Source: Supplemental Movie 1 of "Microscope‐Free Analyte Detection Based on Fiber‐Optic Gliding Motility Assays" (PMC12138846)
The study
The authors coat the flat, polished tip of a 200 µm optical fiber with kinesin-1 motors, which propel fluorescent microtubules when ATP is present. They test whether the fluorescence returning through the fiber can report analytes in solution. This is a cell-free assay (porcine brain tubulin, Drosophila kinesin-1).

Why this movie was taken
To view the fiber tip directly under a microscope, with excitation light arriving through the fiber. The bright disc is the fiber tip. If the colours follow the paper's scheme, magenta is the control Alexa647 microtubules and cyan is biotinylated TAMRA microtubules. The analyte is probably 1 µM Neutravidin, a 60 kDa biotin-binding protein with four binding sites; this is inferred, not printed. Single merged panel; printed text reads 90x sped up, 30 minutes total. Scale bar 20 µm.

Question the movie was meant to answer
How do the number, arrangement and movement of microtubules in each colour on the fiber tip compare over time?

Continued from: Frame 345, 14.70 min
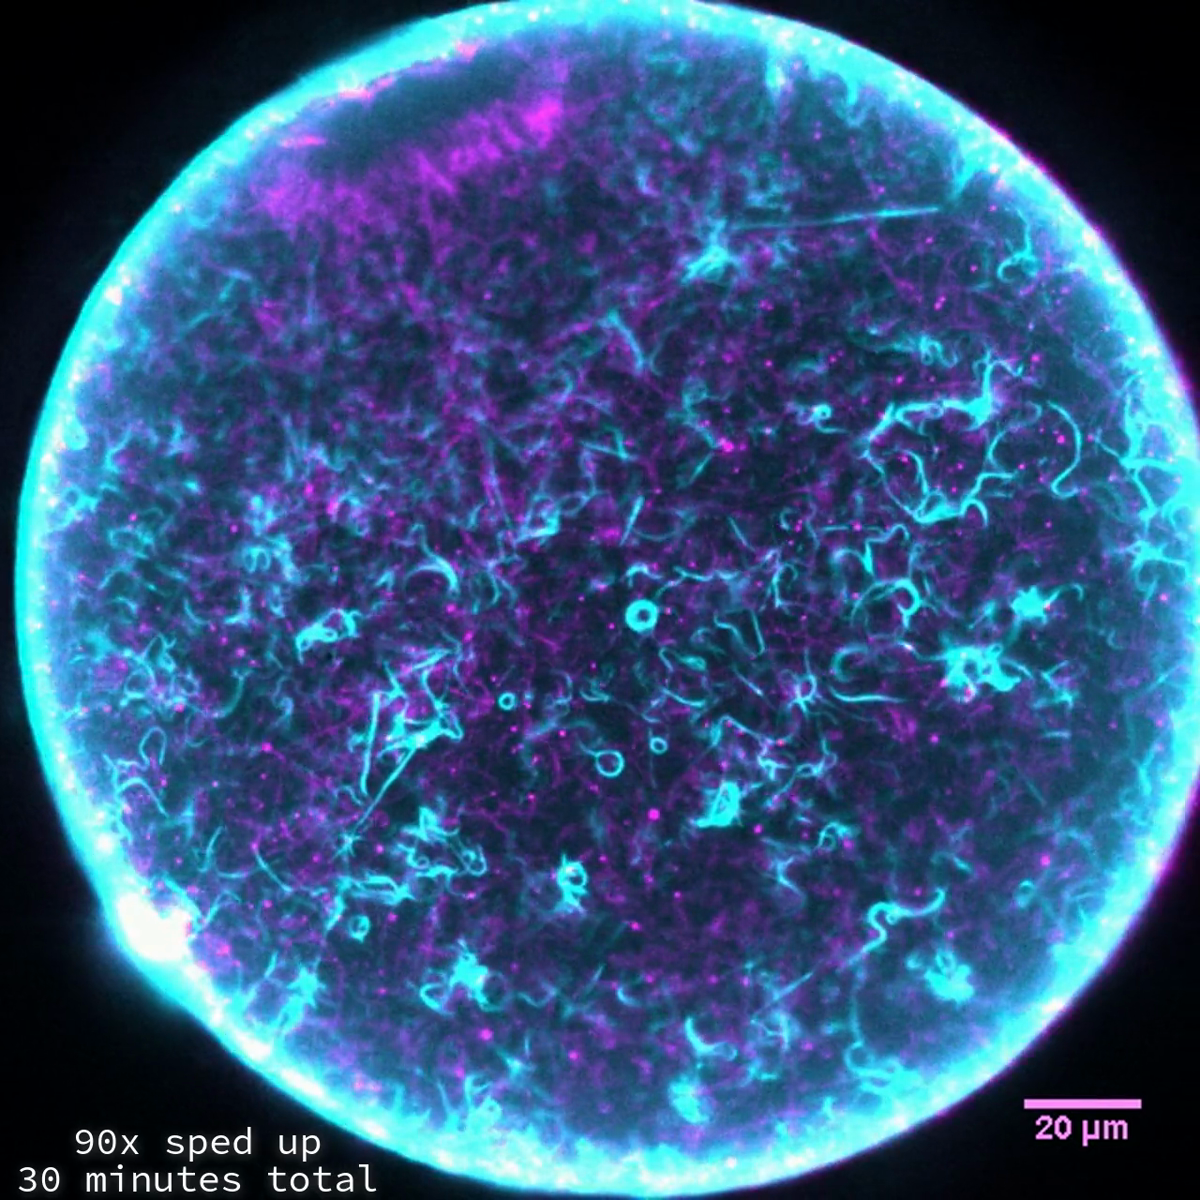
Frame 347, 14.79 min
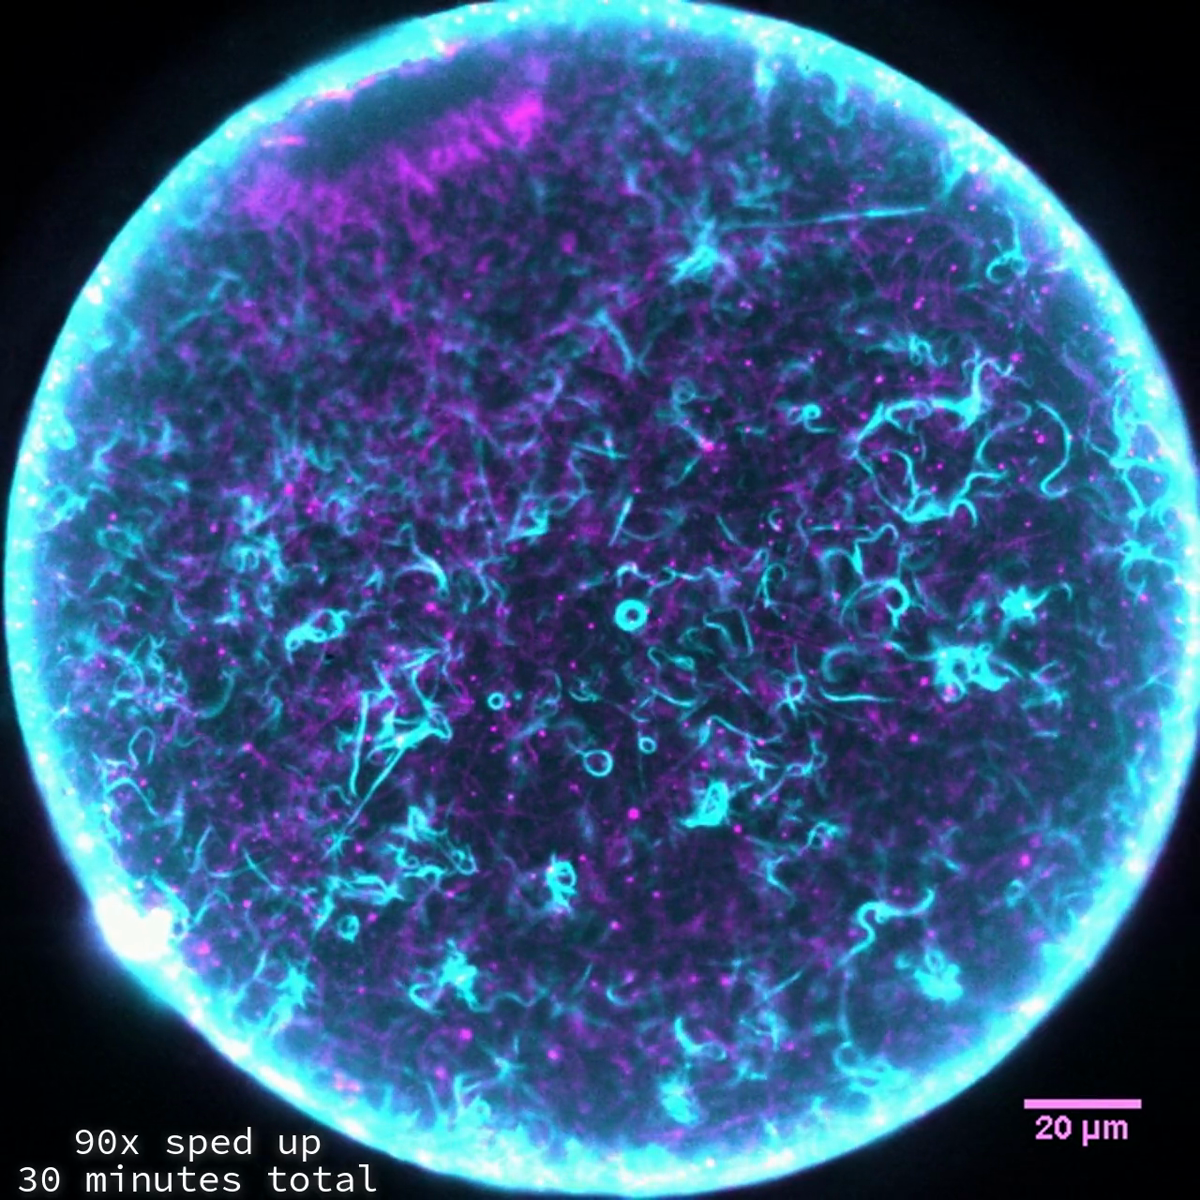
The crosslinked TAMRA network barely changes over these five seconds, although unhindered kinesin-1 could carry a filament several micrometres in that time. The annulus, smaller rings, taut framework and long straight cord keep their shapes and relative positions while the whole tip drifts about 2 µm. Their load is therefore probably held by Neutravidin-biotin links and opposing motors. The oval ring keeps its new, rounder outline, adding no sign of rotation.

Only slack strands seem to respond: above the elongated clump beside the taut framework, a forked arc curls at its upper end, as expected if motors push a filament with one end held.

The fine Alexa647 mesh differs between the landmarks, consistent with continued gliding. Its bright puncta, however, move together about 1.5 µm farther than the TAMRA structures, which fits channels recorded at different moments during drift, with the puncta stuck to the tip rather than gliding. Changes in overlap between the two populations here are therefore not evidence of binding or release.

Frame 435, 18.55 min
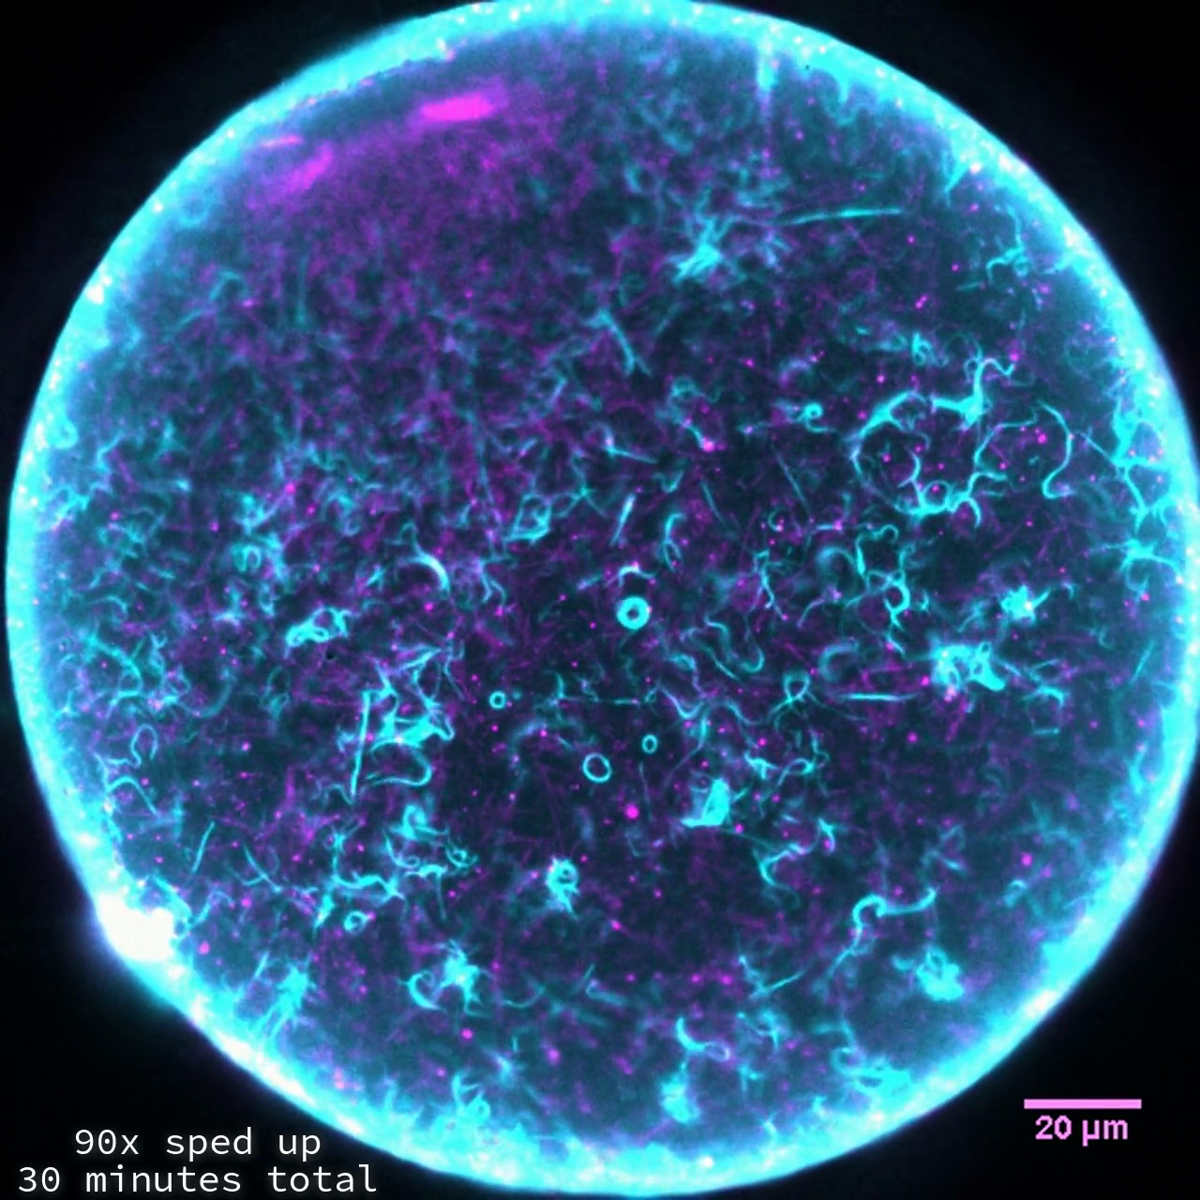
The Alexa647 pile-up along the bare patch fails abruptly. Over about three minutes its comb of tufts sharpens, then within about 40 seconds it is replaced by a short bright bar at the patch edge and a diffuse haze. Nearby TAMRA landmarks, including the star-shaped clump, stay in place and about as sharp, so a field-wide focus change explains this poorly. The tufts probably stood partly off the surface, held at few points, and either folded over or came loose, through flow or mechanical disturbance. The haze could be filaments out of the focal plane.

The linked TAMRA core persists: annulus, small rings and large clumps hold. Between them motors still win locally. The taut framework keeps its upright strand, but its diagonal partner is gone and a curved loop lies nearby. The straight cord near the edge is shorter, perhaps having lost a link to the clump. A new straight strand lies below the annulus.

The Alexa647 mesh also looks thinner around the centre, while stuck puncta remain bright, favouring filament loss or redistribution over bleaching alone.

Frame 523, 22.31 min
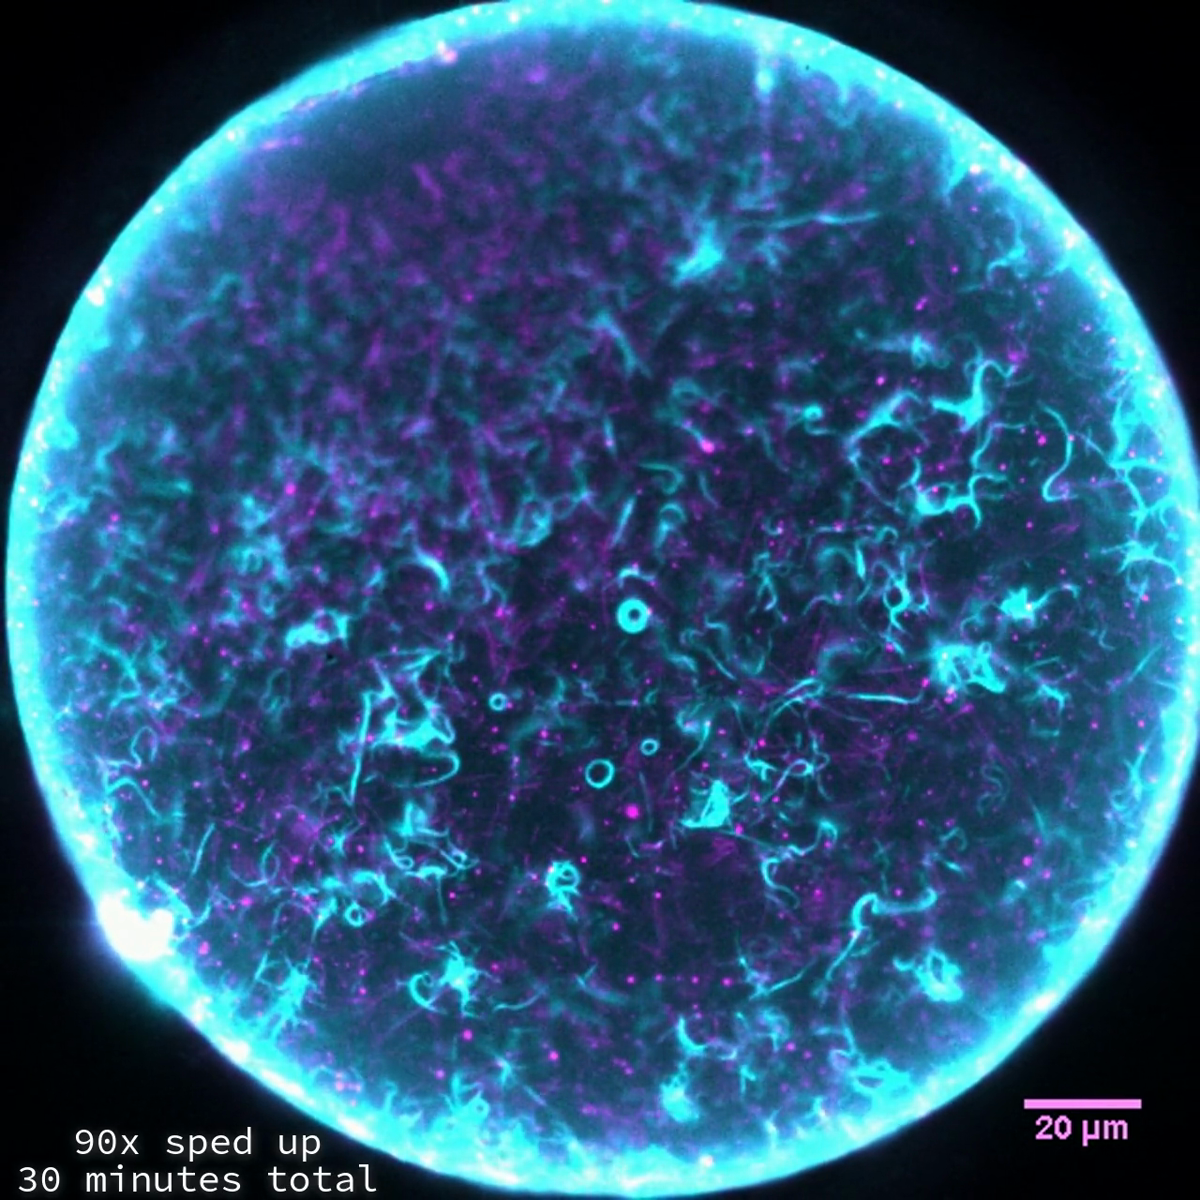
The Alexa647 pile-up is now almost entirely lost from the bare patch. The bright bar at its edge disappears within about 40 seconds, and the haze beside it fades over the next minute or two, leaving mostly dark surface. This favours tufts coming loose over folding down, since folded filaments should stay bright. Released filaments probably drifted out of the focal plane or were swept away. Softening of the nearby star-shaped clump suggests some defocus there too, so the blurred neighbouring mesh is not evidence of further loss.

The linked TAMRA core persists: the annulus, small rings and large clumps hold position. The oval ring is slightly rounder and stays closed, so its outline is probably set by fluctuating pulling. Motors still work weakly held strands: the curved loop below the taut framework keeps its ends but pushes outward by almost 5 µm, as expected if motors feed filament into a loop held at its base. The small clumps below it reshape, the straight strand below the annulus fades away, and the long cord near the edge shortens. The large open loops on the opposite side stay much as they were. Alexa647 filaments also rearrange without coiling, so ATP still supports some gliding.

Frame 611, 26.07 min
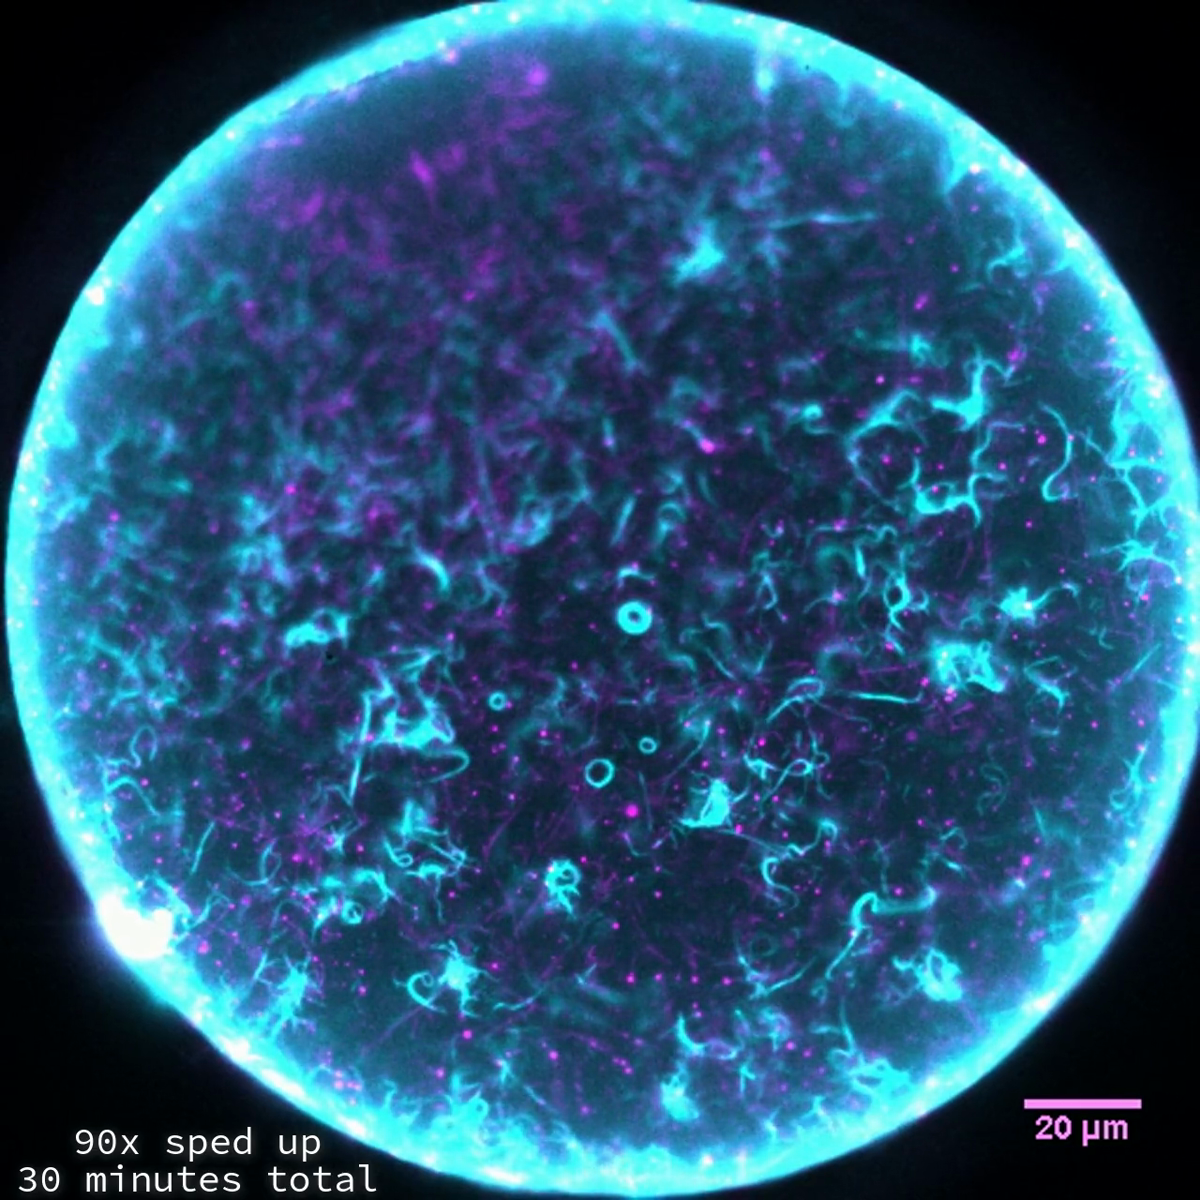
The TAMRA network is now close to mechanical arrest, while the Alexa647 control is still moving. Over almost four minutes the annulus, both small rings, the upright part of the taut framework and most clumps keep their shapes. Motor pulling may be balanced by Neutravidin-biotin links and other anchors, or analyte bound along the filaments may keep motors from stepping. Only weakly held strands yield: the framework's curved loop pushes outward by about another 2 µm and stops by about 24 minutes, and below the lower clump near the centre, a loose strand curls into a small loop. The oval ring stays closed and keeps its orientation, so no rotation is seen.

Fine Alexa647 filaments between these landmarks keep changing position without coiling, so total ATP loss cannot explain the arrest. Their mesh thins between the bare patch and the centre while stuck puncta remain, suggesting continued detachment or redistribution, although soft focus there may contribute. A few Alexa647 tufts brighten beside the patch during the second half of the interval, perhaps as gliding filaments begin to pile up there again, on a much smaller scale than before.

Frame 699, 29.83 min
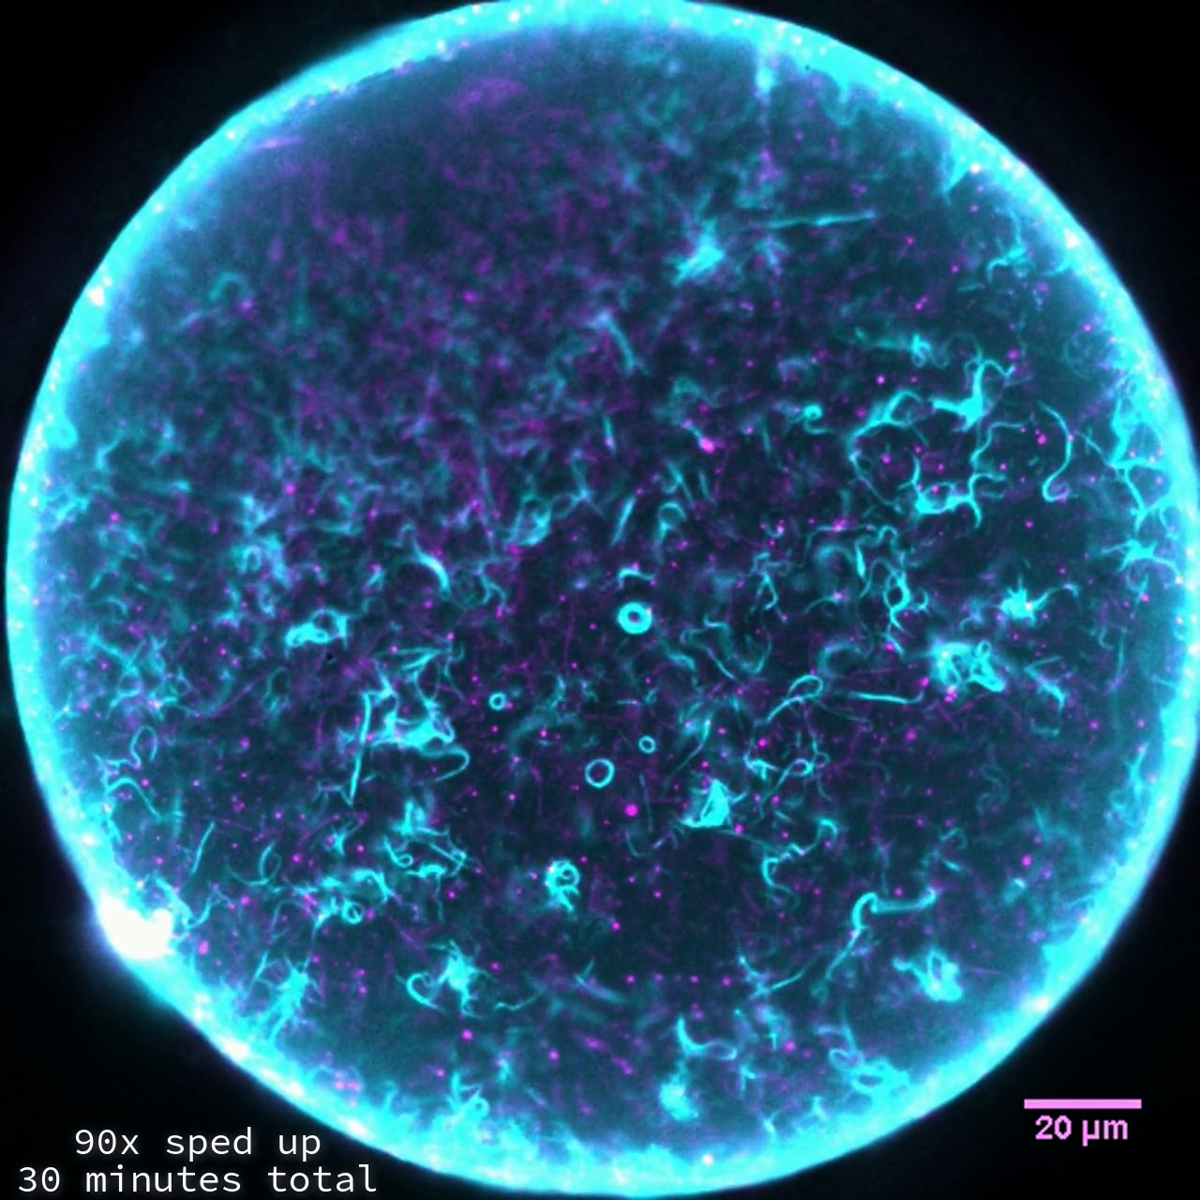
The TAMRA network ends the movie mechanically arrested. The annulus, all three smaller rings, the taut framework with its curved loop, and nearly all large clumps keep their shapes and places for almost four minutes. The few visible TAMRA changes are slight: the free end of the long cord near the edge shifts, and the forked strand on the opposite side bends a little.

The Alexa647 tufts along the bare patch last slightly over a minute, then fade into faint haze, so the renewed pile-up I suggested at 26 minutes did not build. Neighbouring TAMRA strands stay visible, favouring release or dispersal over defocus alone. Fine Alexa647 filaments still change position without coiling but look sparser below the rings, probably through detachment or breakage, since stuck puncta have hardly dimmed.

Overall, both populations began as a shared mesh; TAMRA became fixed rings and clumps while Alexa647 stayed uncoiled and thinned. That contrast supports a biotin-specific effect, probably Neutravidin linking filaments, blocking motors on them, or both, but without an analyte-free two-colour comparison it cannot exclude TAMRA-specific light damage or other sticking.

